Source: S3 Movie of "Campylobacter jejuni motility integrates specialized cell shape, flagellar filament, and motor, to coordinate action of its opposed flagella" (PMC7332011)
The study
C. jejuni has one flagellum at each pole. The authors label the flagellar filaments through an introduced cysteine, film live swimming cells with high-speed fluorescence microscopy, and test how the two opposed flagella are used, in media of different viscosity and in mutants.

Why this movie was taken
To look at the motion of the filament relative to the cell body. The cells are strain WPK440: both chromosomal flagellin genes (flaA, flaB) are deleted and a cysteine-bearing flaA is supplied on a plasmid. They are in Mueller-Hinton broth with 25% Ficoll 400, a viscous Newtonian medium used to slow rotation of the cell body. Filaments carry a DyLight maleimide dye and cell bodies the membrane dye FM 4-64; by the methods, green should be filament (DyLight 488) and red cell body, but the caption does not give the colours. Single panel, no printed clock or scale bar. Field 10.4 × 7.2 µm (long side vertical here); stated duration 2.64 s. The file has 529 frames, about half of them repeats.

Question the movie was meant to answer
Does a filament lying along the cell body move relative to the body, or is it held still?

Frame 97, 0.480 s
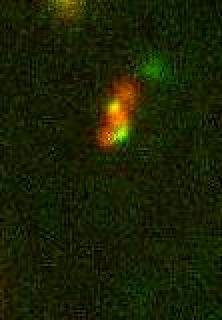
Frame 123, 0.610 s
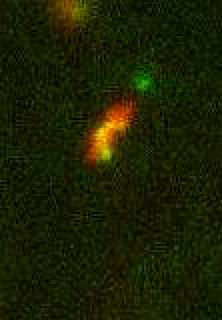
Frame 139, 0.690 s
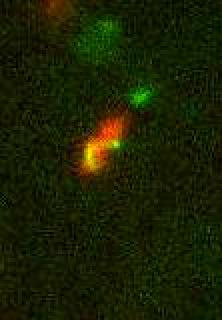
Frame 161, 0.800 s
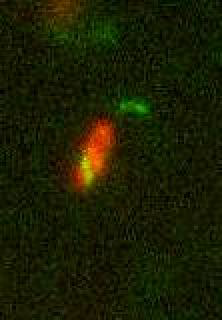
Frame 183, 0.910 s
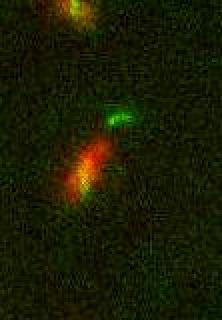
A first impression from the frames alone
The wrapped filament turns against the body, and the rate mismatch widens after the second release. Seen: DyLight bands run rearward over the body at about 20-26 per second for most of the movie. The FM 4-64 outline rolls at about 12 per second in the first long run and about 4-8 per second after 1.18 s. At nearly constant body tilt (1.270-1.300 s) the DyLight patches exchange flanks, so the filament is not fixed to the surface. Inference: the filament keeps nearly the same rate while body roll roughly halves, so the two are not geared to each other. That suggests low friction or a fluid gap between filament and envelope.

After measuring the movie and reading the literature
Trailing flagellum slows; wrapped flagellum keeps turning
In one bacterium in one movie, the flagellum wrapped round the body keeps turning about 21-23 times a second while the body's roll falls from about 12 to 4-6 a second and the trailing flagellum also slows, which may be why the body slows, though that cause is untested.

First, what is missing: this is one cell in one movie, and the cause of the change could not be tested. No measurement here gives the trailing motor's direction or torque, the cell's height above the glass, or friction.

What is seen is firm. Frames are all distinct, 5 ms apart. In kymographs along the body axis, filament bands run rearward at 20.9, 22.8, 23.3 and 21.2 per second in the four long wrapped stretches, while the body's helical outline rolls at 12.4, then about 6, 4 and 6 per second. When the filament leaves the body the bands vanish and only faint body-locked bleed-through remains. So the filament is not held to the surface. The authors made the movie to show this, and say so, without rates.

The inference of low friction does not follow. Body and filament have opposite handedness in the paper and both waves travel rearward, so they counter-rotate and their rates add: the relative rate falls from about 33 to 27-29 per second. Unequal rates do not measure friction.

The first reader did not follow the second flagellum. In the first run the trailing filament changes shape almost completely within two frames. From frame 238 it slows to 9 Hz, recovers to about 15 Hz in the next release, and from frame 332 moves at about 4 Hz (views). A plausible account is that the trailing motor lost output, the heavily loaded wrapped motor kept its pace, and the body answered mainly to one motor.

In S4 a two-flagellum cell has wrapped filament 50 Hz and body 78 Hz; a one-flagellum wrapped cell has 108 and 44 Hz. The body turns less per filament turn without a trailing flagellum, as expected. But the wrapped rate itself differs twofold there, and these are one cell each.

Several measurements go against the account. Body roll rises from about 4 to 6 Hz late while the trailing filament stays near 4 Hz. Speed is lowest, 1.0 um/s, when the trailing filament is at 9 Hz, and rises to 1.9 and 2.6 um/s when it is slower. Locking of the trailing filament to the body was not shown. Its first-run rate has no clean single peak. Extra drag near glass may therefore contribute, and a straight filament spinning on its axis would look still.

The state itself is known: a Helicobacter suis cell swam on its wrapped bundle with the extended one inactive and the body barely rotating. What is left as new is the set of three rates followed through one C. jejuni cell.

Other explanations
(1) Higher body drag, near or touching glass: about 20%. For: focus and speed change, and points (a) and (b) above do not track the trailing filament. Against: does not by itself slow the trailing filament, which sweeps widely and is not stuck. May act together with the main cause. Height above glass was not measurable. (2) Trailing motor partly turning the other way and cancelling body torque: about 12%. For: body roll slows or briefly reverses around releases. Direction of a short slow filament cannot be read. (3) Low friction or fluid gap changing with time: about 5%. Does not explain the trailing filament slowing. (4) Alias, repeated frames, bleed-through or tilt: under 3%; tested in a check. (5) Trailing filament straight and spinning on its own axis, so only looking slow, as S20's caption allows for all-FlaA filaments: not excluded and untested; the drop in body roll argues against it. Bleaching would lower, not raise, frame-to-frame similarity.

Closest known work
Nearest, opened: PMC6158295 (Helicobacter suis, passages read). A bipolar cell swims with the wrapped bundle active while the extended one rests, and the body 'does not seem to rotate significantly'; swimming and body roll are modelled from motor torques. Same state; differs in species, in unlabelled phase contrast, and in lasting 0.17 s with no before-and-after rates quoted. Source PMC7332011 (opened, passages): same filament-over-body rotation, without rates over time. Left as new: rates of wrapped filament, body and trailing filament followed through four wrapped stretches of one C. jejuni cell. Abstracts only, not opened: PMC5711944, PMC12820085, PMC9021275.

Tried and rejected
Repeated frames: rejected by noise correlation. Phase lock of trailing filament to body: not shown over shifted controls. Trailing filament as sole cause of body roll and speed: not a clean fit, since roll and speed rise late while it stays near 4 Hz. S7 TIRF: tracker jumped to noise, numbers discarded. PCA phase of the filament dropped turns in weak late signal, so spectra and autocorrelation are used. Lateral centroid of the trailing filament dominated by 12 Hz body wobble. S2, S8 and S9 were not measured.

